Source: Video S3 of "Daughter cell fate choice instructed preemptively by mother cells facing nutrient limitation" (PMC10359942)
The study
The authors follow single hTERT-RPE1 cells (untransformed, immortalised human retinal pigment epithelial cells) by live imaging, to ask how nutrient removal affects cell cycle progression and the choice between proliferation and quiescence, and what the CDK inhibitor p21 does in it.

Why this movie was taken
It is a test of a tool, an auxin-inducible degron designed for induced degradation of p21. Both endogenous CDKN1A alleles carry a miniIAA7-mTurquoise2 tag; the cells also express the F-box protein AtAFB2-mCherry. Cells were kept 24 h in 10 µM Nutlin-3 to let p21 accumulate, then imaged; 500 µM IAA (the inducer) was added about 4 h into imaging. Panels, left to right: p21 (cyan here, although the caption says green), AtAFB2 (red), transmitted light, merge. One frame every 15 min; printed clock (h:min) from 00:00 to 07:30, with a label giving minutes since IAA. No scale bar visible.

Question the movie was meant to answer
How does the tagged p21 signal behave before and after IAA is added, over what time, and is it the same in all cells?

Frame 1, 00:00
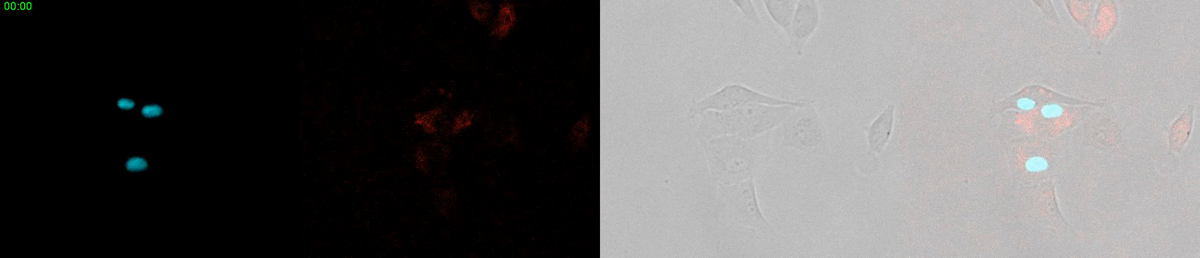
P21 has built up in the nuclei of three cells, as expected after 24 h of Nutlin-3. The drug blocks MDM2 from binding p53, so stabilised p53 drives CDKN1A transcription. p21 then binds cyclin-CDK complexes, especially those of CDK2, and holds back cell cycle entry. Because both endogenous alleles are tagged, mTurquoise2 reports the cell's own p21, the balance of synthesis and breakdown.

The plant F-box protein AtAFB2 is designed to join the human SCF ubiquitin ligase. IAA should act as a molecular glue between AtAFB2 and the miniIAA7 degron, so that p21 is ubiquitinated and sent to the proteasome. No IAA is present yet, so this frame is the baseline for asking how fast and how uniformly p21 is lost.

The two halves of the system are unevenly matched. The middle p21-positive cell has the most AtAFB2-mCherry, in two patches beside its nucleus; the lower cell has a weaker signal, and the uppermost only a faint haze and two spots. In mouse stem cells AtAFB2-mCherry is also mostly cytoplasmic, yet enough to degrade nuclear proteins (PMC8599953). Other cells, including the AtAFB2-rich pair at the field's edge, show no visible p21: they may respond weakly to Nutlin, lose some p21 without IAA, or fall below the display threshold.

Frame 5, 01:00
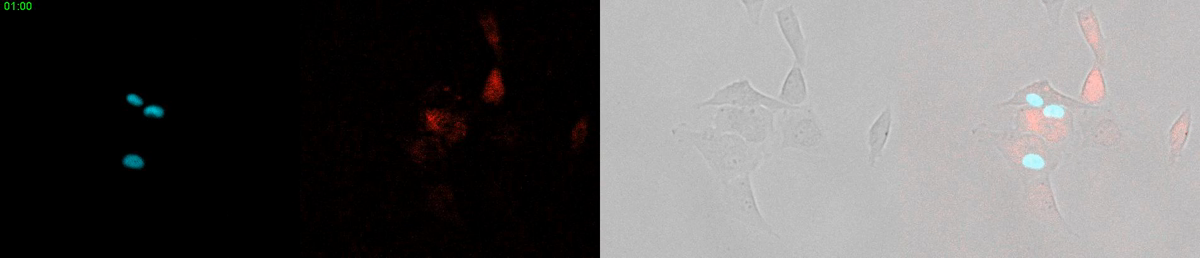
P21 stays high in all three nuclei through this hour without IAA. In other cells p21 turns over with a half-life of roughly an hour or less, so a steady signal probably means that p53-driven synthesis is still replacing what is broken down. The summed mTurquoise2 signal slips by only about 7%, so AtAFB2 alone causes no marked loss, though a small one could not be told from focus.

Cells remain motile under Nutlin. One of the AtAFB2-rich, p21-negative cells migrates toward the cluster, stretching by 00:45 and then compacting into a teardrop beside the uppermost cell, while its partner trails behind.

AtAFB2 brightens in the middle p21-positive cell as its two patches join into a ring beside the nucleus. The isolated cell away from the cluster brightens as well, so focus probably contributes, along with thicker cytoplasm, and new protein need not be invoked. The uppermost p21-positive cell still has only faint AtAFB2 and two spots, making it a useful test of how much AtAFB2 is enough.

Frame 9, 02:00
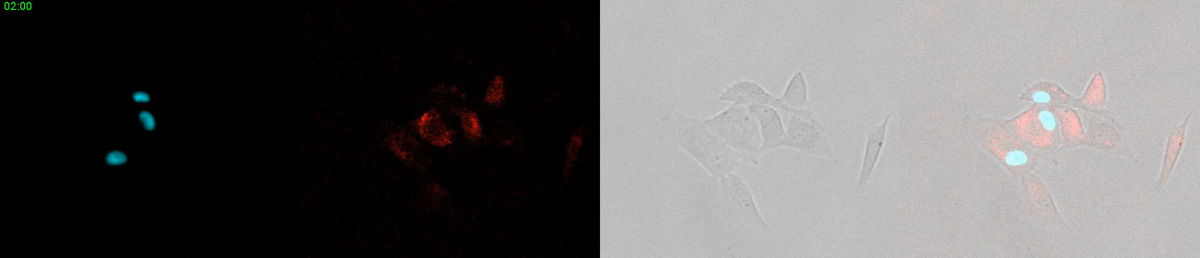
P21 is still at its Nutlin plateau two hours in: all three nuclei keep their mTurquoise2 signal with no progressive loss. Because the middle cell carries plenty of AtAFB2 around its nucleus and still holds p21, this strengthens the case that the degron does little visible work without IAA.

p21-bearing cells are not held still. The AtAFB2-rich, p21-negative migrant sends a protrusion toward the cluster by 01:15 and wedges between the uppermost cell and its neighbours by 01:45, settling against the middle cell. Its partner follows into the space it left. The middle nucleus turns from tilted to steep as the migrant arrives, perhaps because the neighbour presses on it or its own cytoskeleton rearranges.

The migrant's AtAFB2 signal dims as it spreads at 01:45 and partly recovers by 02:00, which supports thickness rather than turnover. Even among p21-high cells it shows no p21, so the difference is probably cell-intrinsic.

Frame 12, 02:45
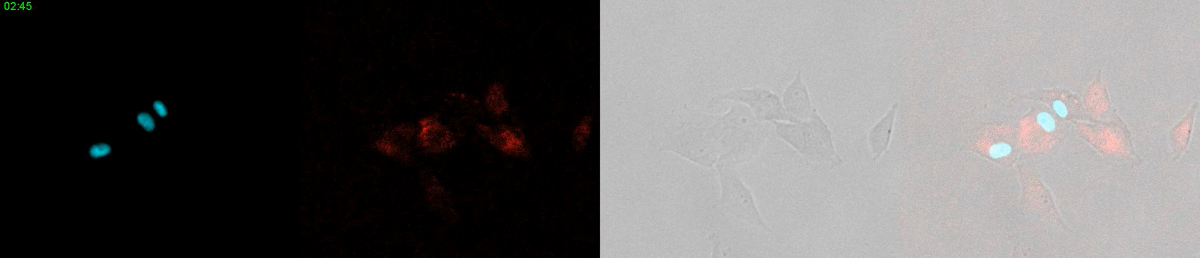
P21 is not only maintained for a further 45 minutes without IAA but edges upward: mTurquoise2 rises by roughly 5 to 10% per nucleus, most in the lower one. Nutlin-driven synthesis may be slightly ahead of breakdown, although a rise this small could also come from focus. Either way, AtAFB2 without inducer is not eroding the pool over almost three hours.

Contacts among the cells keep turning over while p21 stays high. The AtAFB2-rich migrant pulls away from the middle cell, stretching by 02:15 along or over its AtAFB2-poor neighbour, and by 02:45 its signal gathers at the far end. This is probably a reversal of polarity, perhaps prompted by contact. The uppermost p21-positive cell shifts toward the vacated side, its nucleus swinging from flat to steep and closing on the middle one. The middle nucleus leans back as the migrant leaves, which fits neighbour pressure, though its own cytoskeleton could do the same.

The middle cell's p21-filled nucleus, marked by its nucleolus, sits at the edge of the AtAFB2 ring rather than in its dark centre. The centre is therefore probably cytoplasm that holds little AtAFB2, perhaps because organelles crowd it.

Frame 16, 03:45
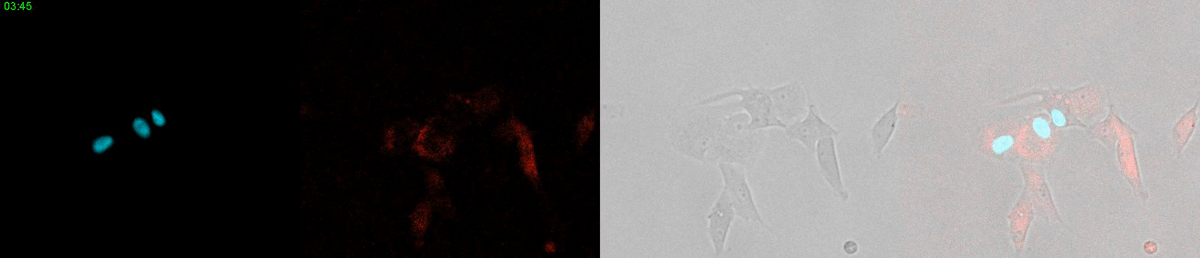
P21 is still high 3 h 45 min into imaging, just before the planned IAA addition. Summed over the three nuclei, mTurquoise2 is about 15% above its level at 01:00, so the baseline drifts gently upward; Nutlin-driven synthesis probably slightly outpaces breakdown, although focus could contribute. A sustained fall after IAA would run against this trend and could not be put down to bleaching.

AtAFB2 in the middle cell now forms a clearer crescent, and the p21-filled nucleus lies in its open side. This supports mostly cytoplasmic AtAFB2, though the dark centre extends beyond the nucleus. IAA-driven loss may therefore depend on a small nuclear pool or on shuttling.

The AtAFB2-rich migrant contracts into a compact, bright body at 03:00, then draws out into a spindle away from the cluster and slides past its AtAFB2-poor neighbour. Its partner flattens beside the uppermost cell and dims, again suggesting thickness rather than turnover. Another AtAFB2-positive cell crawls into the field and reaches the lower AtAFB2-poor cell. It too shows no visible p21, so AtAFB2-positive cells clearly differ in p21 before the inducer. A small round body with AtAFB2-channel signal also settles in the migrant's path at 03:00, perhaps a rounded cell or fragment.

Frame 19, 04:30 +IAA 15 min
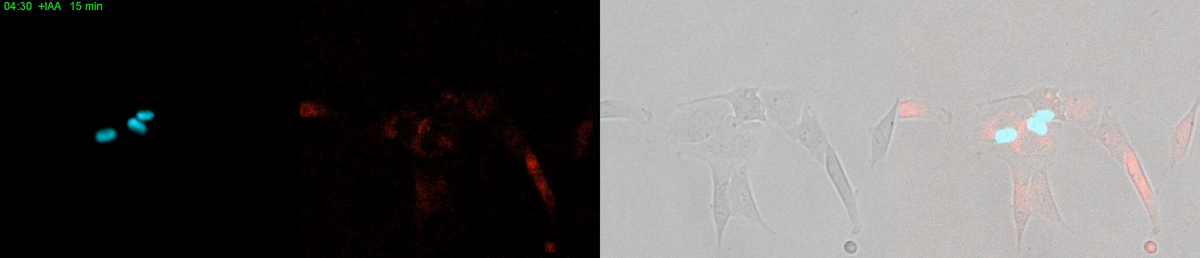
P21 has not begun to fall 15 minutes after IAA: all three nuclei are at least as bright as when the inducer was added. IAA must enter the cells and bridge AtAFB2 to the degron, and the resulting breakdown must then outpace Nutlin-driven synthesis. A large nuclear p21 pool facing mostly cytoplasmic AtAFB2 could lengthen that lag, so one frame after addition does not yet test the tool.

The middle nucleus, and to a lesser degree the uppermost, looks brighter, but this begins by 04:00, before IAA. The uppermost nucleus swings flat against the middle one, which narrows and brightens at one end. At 04:00 its peak rises by about a third while its total signal barely changes, so tilting or compression concentrates existing p21 rather than new p21 appearing.

AtAFB2 persists in the cluster, and at 04:00 it clearly surrounds the lower p21-filled nucleus, so that cell is well enough supplied to test the degron. The migrant thins into a longer spindle, and another AtAFB2-positive, p21-negative cell extends into the field, so motility continues through IAA addition.

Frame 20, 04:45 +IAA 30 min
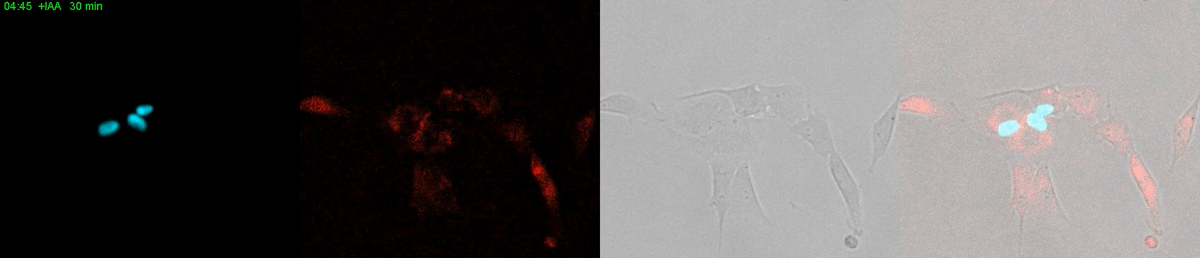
P21 has still not yielded to IAA 30 minutes after the labelled addition. All three nuclei now give their strongest mTurquoise2 signal so far, about 7 to 11% above 15 minutes ago, so breakdown is not yet visibly winning against Nutlin-driven synthesis.

This extra brightness probably does not report new p21. AtAFB2-mCherry brightens in most cells at once, including those without visible p21, its background rises too, and the transmitted light darkens. A change shared by every channel points to focus or the bath rather than to synthesis of either protein. It could mask a small early loss, so the exact start of breakdown cannot be read from this frame.

AtAFB2 now outlines the lower p21-filled nucleus as a dark hole, confirming that it is mostly cytoplasmic there. In the middle cell the nucleus, with its nucleolus, still sits on the open side of the AtAFB2 crescent.

The migrant's leading tip reaches the small round AtAFB2-positive body that had been lying ahead of it.

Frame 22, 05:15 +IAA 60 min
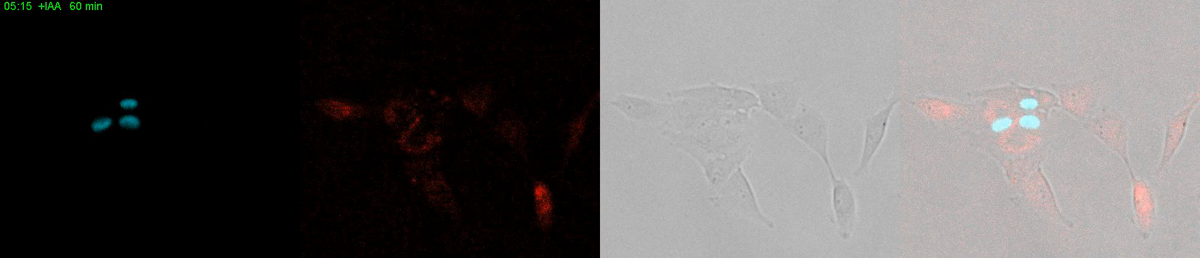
P21 is now being lost in all three nuclei: by 60 minutes after IAA mTurquoise2 is down to about 60 to 65% of its level at addition, though still well above background. This supports IAA having coupled AtAFB2 to the degron, so that proteasomal breakdown outpaces p53-driven synthesis. At 45 minutes the signal has come down from its 30-minute high, but only to the level at addition or slightly below it, so the clear decline begins around 45 minutes. That lag probably covers IAA uptake, complex assembly and the work of outrunning synthesis.

The fall is not quite synchronous. At 45 minutes the uppermost nucleus still matches its level at addition, while the middle and lower ones are some 6 to 7% below theirs; it then drops with them by 60 minutes. Its faint AtAFB2 may slow the start, yet evidently does not prevent loss. The middle nucleus swings flat as the two separate, so a change of shape could alter its brightness, but the lower nucleus dims with little change of shape.

The migrant's AtAFB2 stays bright as it compacts, which argues against focus alone explaining the p21 loss. The round body at its tip is gone by 60 minutes, either engulfed, as retinal pigment epithelial cells can do, or swept away.

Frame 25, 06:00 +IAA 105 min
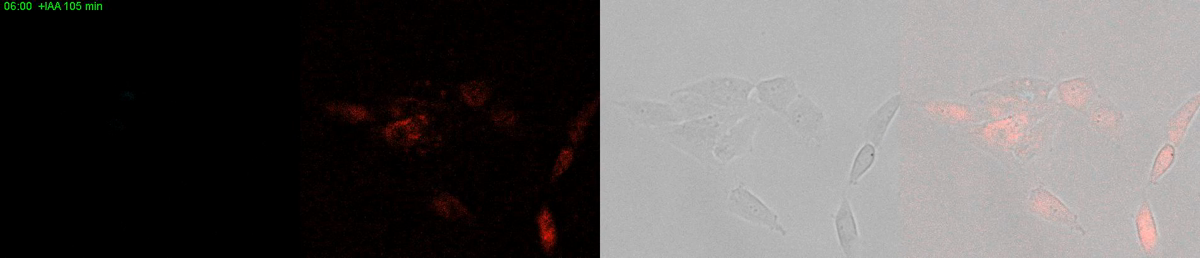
IAA-driven breakdown has now all but emptied the nuclei of p21. mTurquoise2 falls to roughly 30 to 35% of its level at addition by 75 minutes and to about 5 to 17% by 90; by 105 only a trace remains in the uppermost nucleus and barely anything in the two below. Once under way, the displayed signal halves at least every 20 minutes or so. If Nutlin is still present, p53-driven synthesis should continue, so SCF-AtAFB2 breakdown must far outpace it. Nuclei do not swell as they fade, so dilution by spreading is not the cause, and persistent AtAFB2-mCherry argues against a general loss of focus. Some p21 may remain below the display threshold.

All three cells respond, but with offsets of about one frame. The lower nucleus, now beside the AtAFB2-positive cell at the cluster's outer edge, is almost gone by 90 minutes; the uppermost lasts longest. The order does not simply follow AtAFB2: the uppermost has the least and is slowest, but the middle cell has the most and still lags behind the lower one. Local nuclear AtAFB2, IAA entry or p21 synthesis may matter too.

CDK2 is probably being released from p21, but no cell visibly divides. One AtAFB2-positive cell detaches from the cluster by 90 minutes, so motility continues.

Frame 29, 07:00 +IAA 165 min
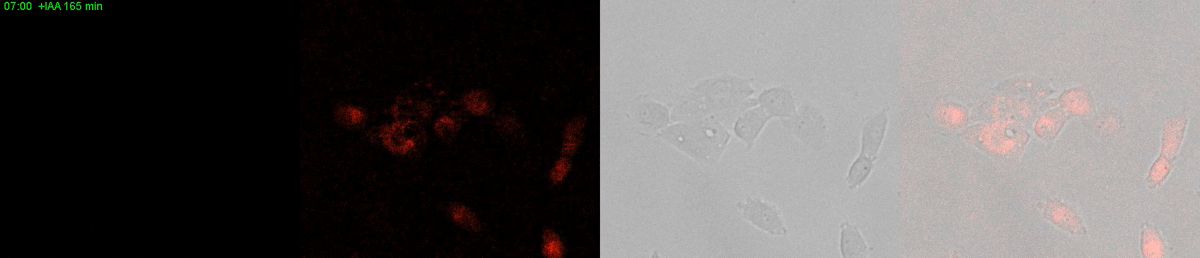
P21 has now fallen below detection in all three nuclei, and breakdown is holding it there. The last trace, in the uppermost nucleus, is gone by 120 minutes after IAA, and no mTurquoise2 returns through 165. Since Nutlin-driven synthesis probably continues, SCF-AtAFB2 must be destroying new p21 nearly as fast as it is made. Visible clearance therefore took roughly 60 to 75 minutes after a lag of about 45 minutes, and the small offsets between cells have closed at the same endpoint. A residual pool could still hide beneath the display threshold.

AtAFB2-mCherry persists across the cluster, so the F-box protein is not visibly used up. One small cluster cell brightens as it compacts by 165 minutes, which again fits thickness.

The AtAFB2-rich cell, which held the middle p21 nucleus, shows round bodies from 150 minutes. The largest lies against the nucleolus, and the notch in AtAFB2 there was already present at 135 minutes, before the body appeared. The notch is therefore mainly the nucleus excluding AtAFB2; the body is probably a vacuole or macropinosome over or beside it, and its cause is unclear.

No cell visibly divides, but this is too soon to judge cell cycle re-entry.

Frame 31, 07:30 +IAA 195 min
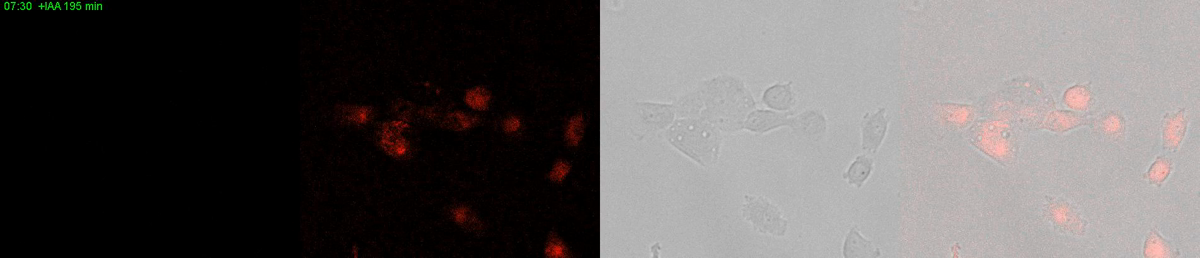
P21 stays cleared to the end of the movie: no mTurquoise2 returns to the three nuclei at 180 or 195 minutes after IAA, more than an hour after the last trace vanished. If Nutlin is still driving synthesis, SCF-AtAFB2 must be removing new p21 before it accumulates. The steady, slightly rising signal before IAA argues against bleaching, but with no IAA-free control here, a medium change that diluted Nutlin could also contribute.

All three informative cells therefore reach the same visible endpoint, differing only slightly in timing. Cells without visible p21 at the start cannot test the degron.

AtAFB2-mCherry persists, and its changes follow cell shape: the outermost cluster cell brightens as it compacts, while its neighbour stretches and its signal spreads. The round bodies in the AtAFB2-rich cell also change: the largest shrinks while others become more numerous, as expected of a vesicle system that is still forming and turning over.

One cluster cell rounds up with short projections, and isolated cells become compact or spiky at their edges too, whether or not they ever showed p21. This points to a general change in adhesion or medium rather than to p21 loss. No cell divides; release from p21 arrest remains untested.

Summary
Nutlin-3 stabilises p53, which drives CDKN1A, so p21 accumulates in the nucleus, where it can restrain CDK2 and cell cycle entry. IAA is designed to join the miniIAA7 degron on p21 to AtAFB2, which works in the human SCF ligase, sending p21 to the proteasome.

Three nuclei hold bright p21 from 00:00 through the pre-IAA period, with a gentle rise of about 15% between 01:00 and 04:15, so synthesis matches or slightly exceeds breakdown even with AtAFB2 present. The labels put IAA addition at about 04:15. p21 remains high at 04:30 and reads highest at 04:45, when AtAFB2 and background brighten too, so that peak is probably optical. It is near its level at addition at 05:00 and down to about 60 to 65% by 05:15. It drops to about 5 to 17% by 05:45, is only a trace at 06:00, and is undetectable from 06:15 to 07:30. Breakdown has probably overtaken p53-driven synthesis and kept ahead of it.

AtAFB2-mCherry persists throughout, its brightness often rising as cells compact and falling as they spread. Cells keep moving and trading contacts. None visibly divides, so the movie does not show whether losing p21 restarts the cell cycle.

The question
P21 is maintained for about four hours before IAA, then disappears in all three cells that visibly contained it. No loss is visible through 30 minutes; decline starts at about 45 minutes, is clear by 60, and passes below detection by two hours. Cells are offset by roughly one frame: the lower fades first, the uppermost last. The 00:00, 02:45 and 04:30 frames show the high baseline, 05:15 the decline, 06:00 near-clearance and 06:15–07:30 sustained absence.

The movie answers the timing clearly, apart from the exact start of loss, which the optical change at 04:45 blurs. It answers uniformity only partly: three cells are few, and the others had no visible p21 to lose. Without IAA-free, AtAFB2-negative or proteasome-inhibited controls, it does not by itself prove degron-dependent degradation. Undetectable is also not zero.

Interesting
1. Most cells show no p21 after 24 h of Nutlin, including several rich in AtAFB2. In other RPE1 work, S-phase cells keep p21 low despite Nutlin while G1 and G2 cells accumulate it (PMC5364389), but whether any cell here is in S phase is unknown. AtAFB2 can also cause minor auxin-independent loss of a tagged protein (PMC8599953). The difference is clear; its cause is unknown. Test by staining p53 and p21 with a cell cycle marker, with and without AtAFB2 or a proteasome inhibitor.

2. AtAFB2 looks mostly cytoplasmic around the middle and lower p21-filled nuclei, yet both are cleared, and the uppermost cell clears with only faint AtAFB2. The same was found for nuclear proteins in mouse stem cells (PMC8599953), so a small nuclear pool, or shuttling, may suffice. Clearance order does not simply follow AtAFB2: the lower cell clears before the AtAFB2-rich middle one. Confidence is moderate with three cells. Test with AtAFB2 confined to nucleus or cytoplasm, nuclear export inhibition, and single-cell loss rates plotted against AtAFB2.

3. From 06:45 the AtAFB2-rich middle cell, already cleared of p21, acquires round bodies that multiply as the largest shrinks, and several cells are compact or spiky by 07:30, including some that never showed p21. Vacuoles or macropinosomes, a response to medium or IAA, or stress are possible. Confidence in any link to p21 is low. Test with vehicle, IAA in untagged cells, and dextran or lysosome dyes.

